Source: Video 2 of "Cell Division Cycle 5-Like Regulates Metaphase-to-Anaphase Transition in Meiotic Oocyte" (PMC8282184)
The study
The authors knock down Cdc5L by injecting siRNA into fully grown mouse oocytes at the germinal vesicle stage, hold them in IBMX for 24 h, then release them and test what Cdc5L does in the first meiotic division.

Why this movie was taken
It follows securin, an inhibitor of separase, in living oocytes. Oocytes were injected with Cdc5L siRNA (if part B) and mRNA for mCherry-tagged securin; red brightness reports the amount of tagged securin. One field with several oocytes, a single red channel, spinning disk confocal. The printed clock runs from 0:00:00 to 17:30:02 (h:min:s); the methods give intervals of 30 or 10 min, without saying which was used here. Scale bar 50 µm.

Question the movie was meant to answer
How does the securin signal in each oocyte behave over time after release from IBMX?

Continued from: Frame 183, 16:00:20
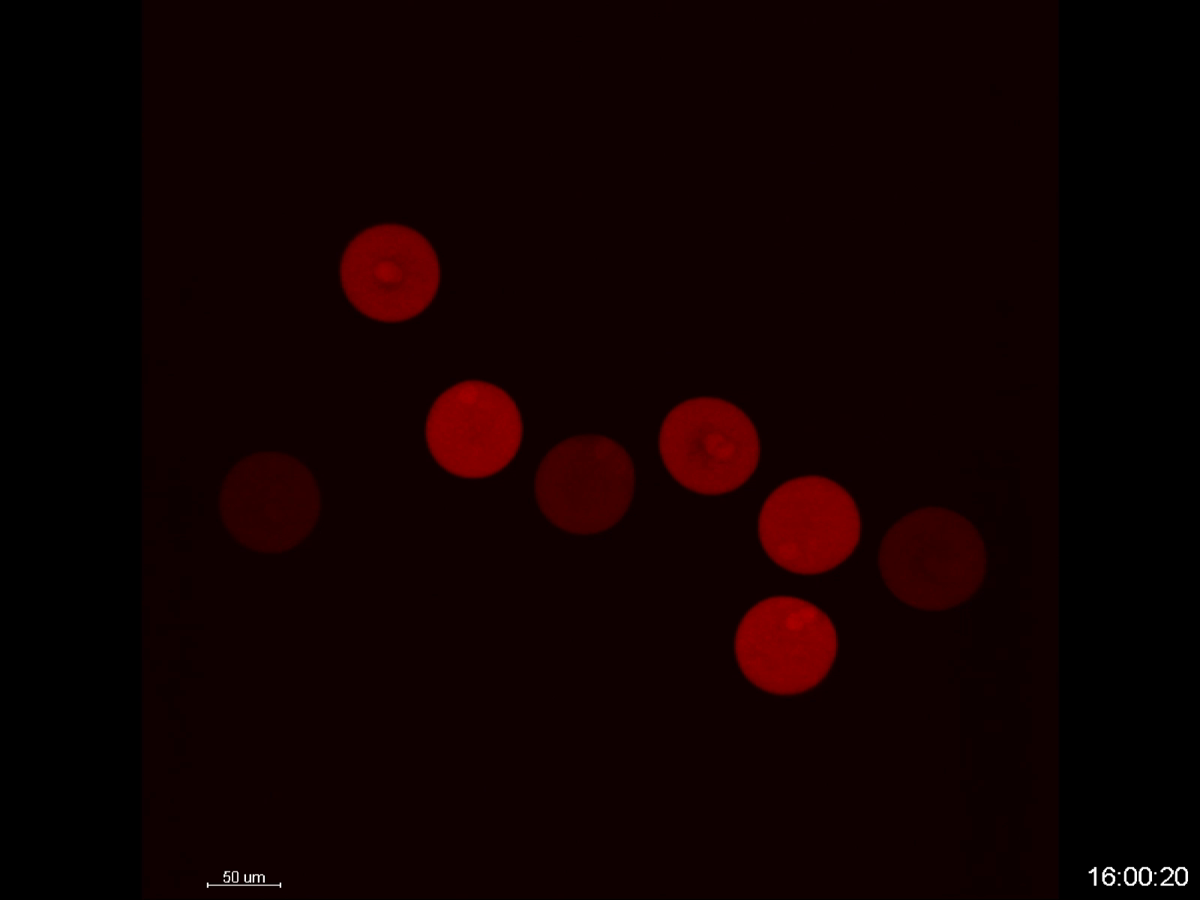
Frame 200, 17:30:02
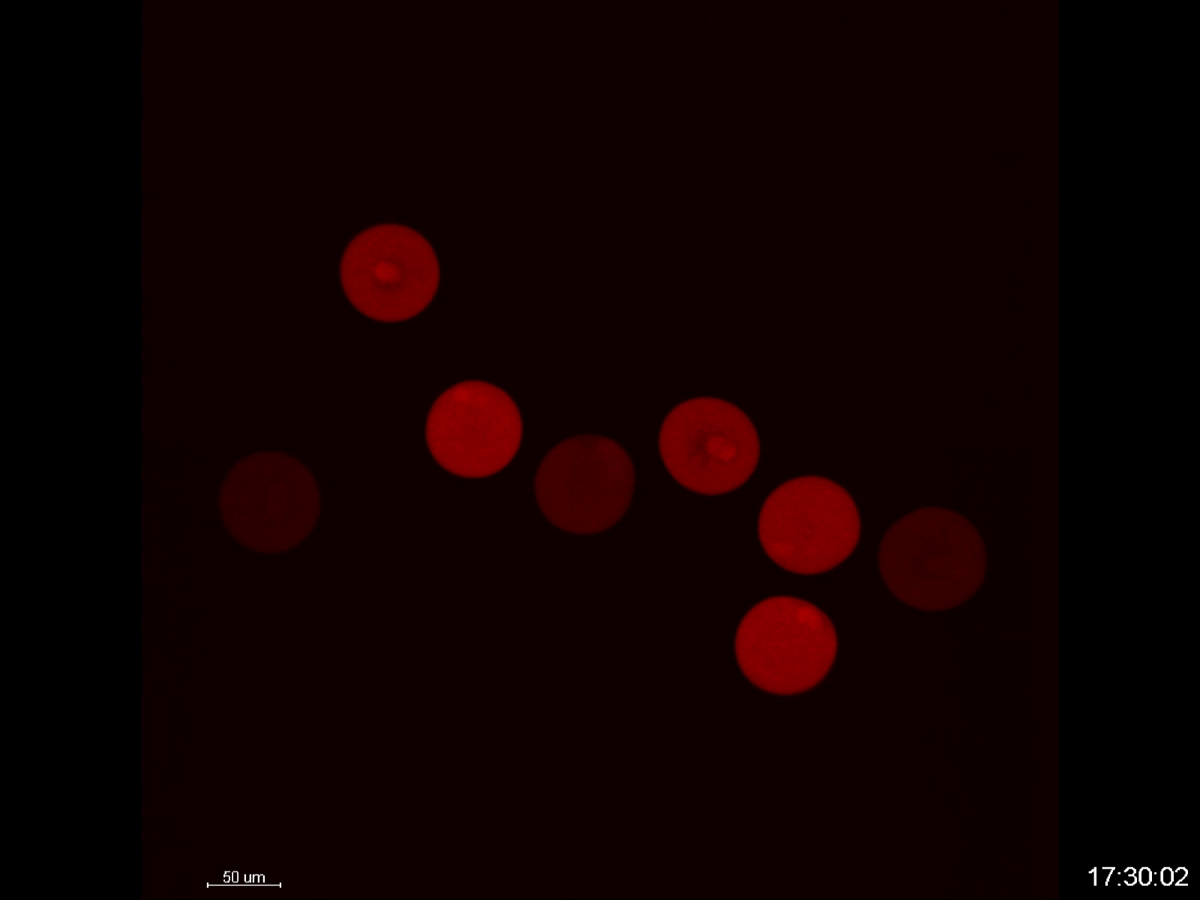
The oocytes reach the end of the recording with their securin essentially unchanged, so APC/C-Cdc20 shows no late activation in any of them. All eight are still round without a distinct polar body in this section, and the end oocyte has stayed at its low level for about five and a half hours. In the third-brightest oocyte the lobes merge into one small patch against the cortex, probably as the presumed spindle turns end-on; in the second-dimmest they stay side by side under the cortex without widening. In other work metaphase spindles can likewise dwell at the cortex for long without making it protrude (PMC6168559).

Over 17.5 hours, then, one oocyte lost about three quarters of its securin slowly, the brightest lost about a quarter, and the other six stayed within about 10% of their start or, in the dimmest, rose by about 15%. That rise suggests translation without net destruction. Excess securin can delay or block meiosis I exit, but the dim cells also kept theirs and stayed undivided, so reporter dose alone is an unlikely cause. In the companion control movie nine of ten oocytes destroy much of their securin, most of them showing a polar body, so the contrast with this group is strong. Persistent checkpoint restraint of APC/C fits best, perhaps through poor chromosome attachment, as seen in human cells depleted of Cdc5L's complex (PMC3777999). A direct shortfall in APC/C activity remains possible; proof needs chromosome and checkpoint markers.

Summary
Securin keeps separase inactive, which preserves the cohesin joining homologous chromosomes until APC/C-Cdc20 destroys securin. Reporter level reflects translation against destruction. At 0:00 all eight oocytes were single cells with different securin loads, most with a central enrichment that is probably a spindle. They held nearly steady to 2:33. By 5:00 the two brightest had each lost about a fifth, but only the end oocyte continued: it fell at a nearly constant proportional rate from about 6:00 to 8:31, then more slowly, and levelled off by about 12:00 at roughly a quarter of its starting brightness. It stayed low to 17:30. The other seven largely kept their securin, and no distinct polar body was seen in any cell. Meanwhile presumed spindles moved: one reached the cortex by about 5:00 and lay along it by 8:31, another made the same journey between about 11:00 and 16:00, and in neither did the paired lobes part. Sustained checkpoint restraint of APC/C before anaphase I is the best explanation, but this movie does not test the checkpoint directly.

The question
Seven of eight oocytes show no sustained securin decline through 17:30: six stay within about 10% of their start or, in the dimmest, rise slightly, and the brightest loses about a quarter, mostly before 5:00. The end oocyte loses about three quarters, mostly between 5:00 and 11:04, then stays low without visible division. Neighbours that stay bright argue against bleaching. In the companion movie, probably the control siRNA group, nine of ten oocytes lose half or more of their securin, starting between about 4:30 and 10:00, most with a polar body visible afterwards. The end oocyte takes 2.9 hours to fall from 80% to 45%, against about 1.1 to 2.2 hours in the controls that fall that far. The reporter's behaviour is therefore clear and differs strongly from that of the controls. Attribution to Cdc5L is supported but not proven, since the treatment is inferred from file order, each group is one field, and the delay between IBMX release and clock zero is unknown.

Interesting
1. The end oocyte destroyed as much reporter as controls do, but slowly and without a visible polar body. APC/C may have been weakly active while endogenous securin or cyclin B1-Cdk1 still restrained separase; slow securin loss occurs elsewhere under an active checkpoint (PMC8280194). Failing translation is an alternative, and its briefly flattened rim around 13:30 leaves room for a polar body out of the plane. The loss is certain, the cause is not. Imaging cyclin B1 with a separase sensor in three dimensions, and repeating with destruction-resistant securin or a proteasome inhibitor, would separate these.

2. Securin concentrates in central patches, paired in some cells, and two oocytes end with an oval patch beside a dimmer surrounding zone. Securin accumulates on the meiosis I spindle in other work (PMC8358270), and the control oocytes show similar patches, so a spindle link is likely; the gap between lobes may be chromosomes, and the dim zone may be organelles excluding cytoplasm. Tubulin, DNA and mitochondrial markers, with an mCherry-only control, would test it.

3. Presumed spindles migrate to the cortex and turn along it while securin stays high, hours apart in two oocytes. Migration thus appears to continue without anaphase, as it can when separase is inhibited, although tilting through the section could contribute, so confidence is moderate. Three-dimensional imaging of chromosomes and the actin cap, with and without actin inhibition, would decide.

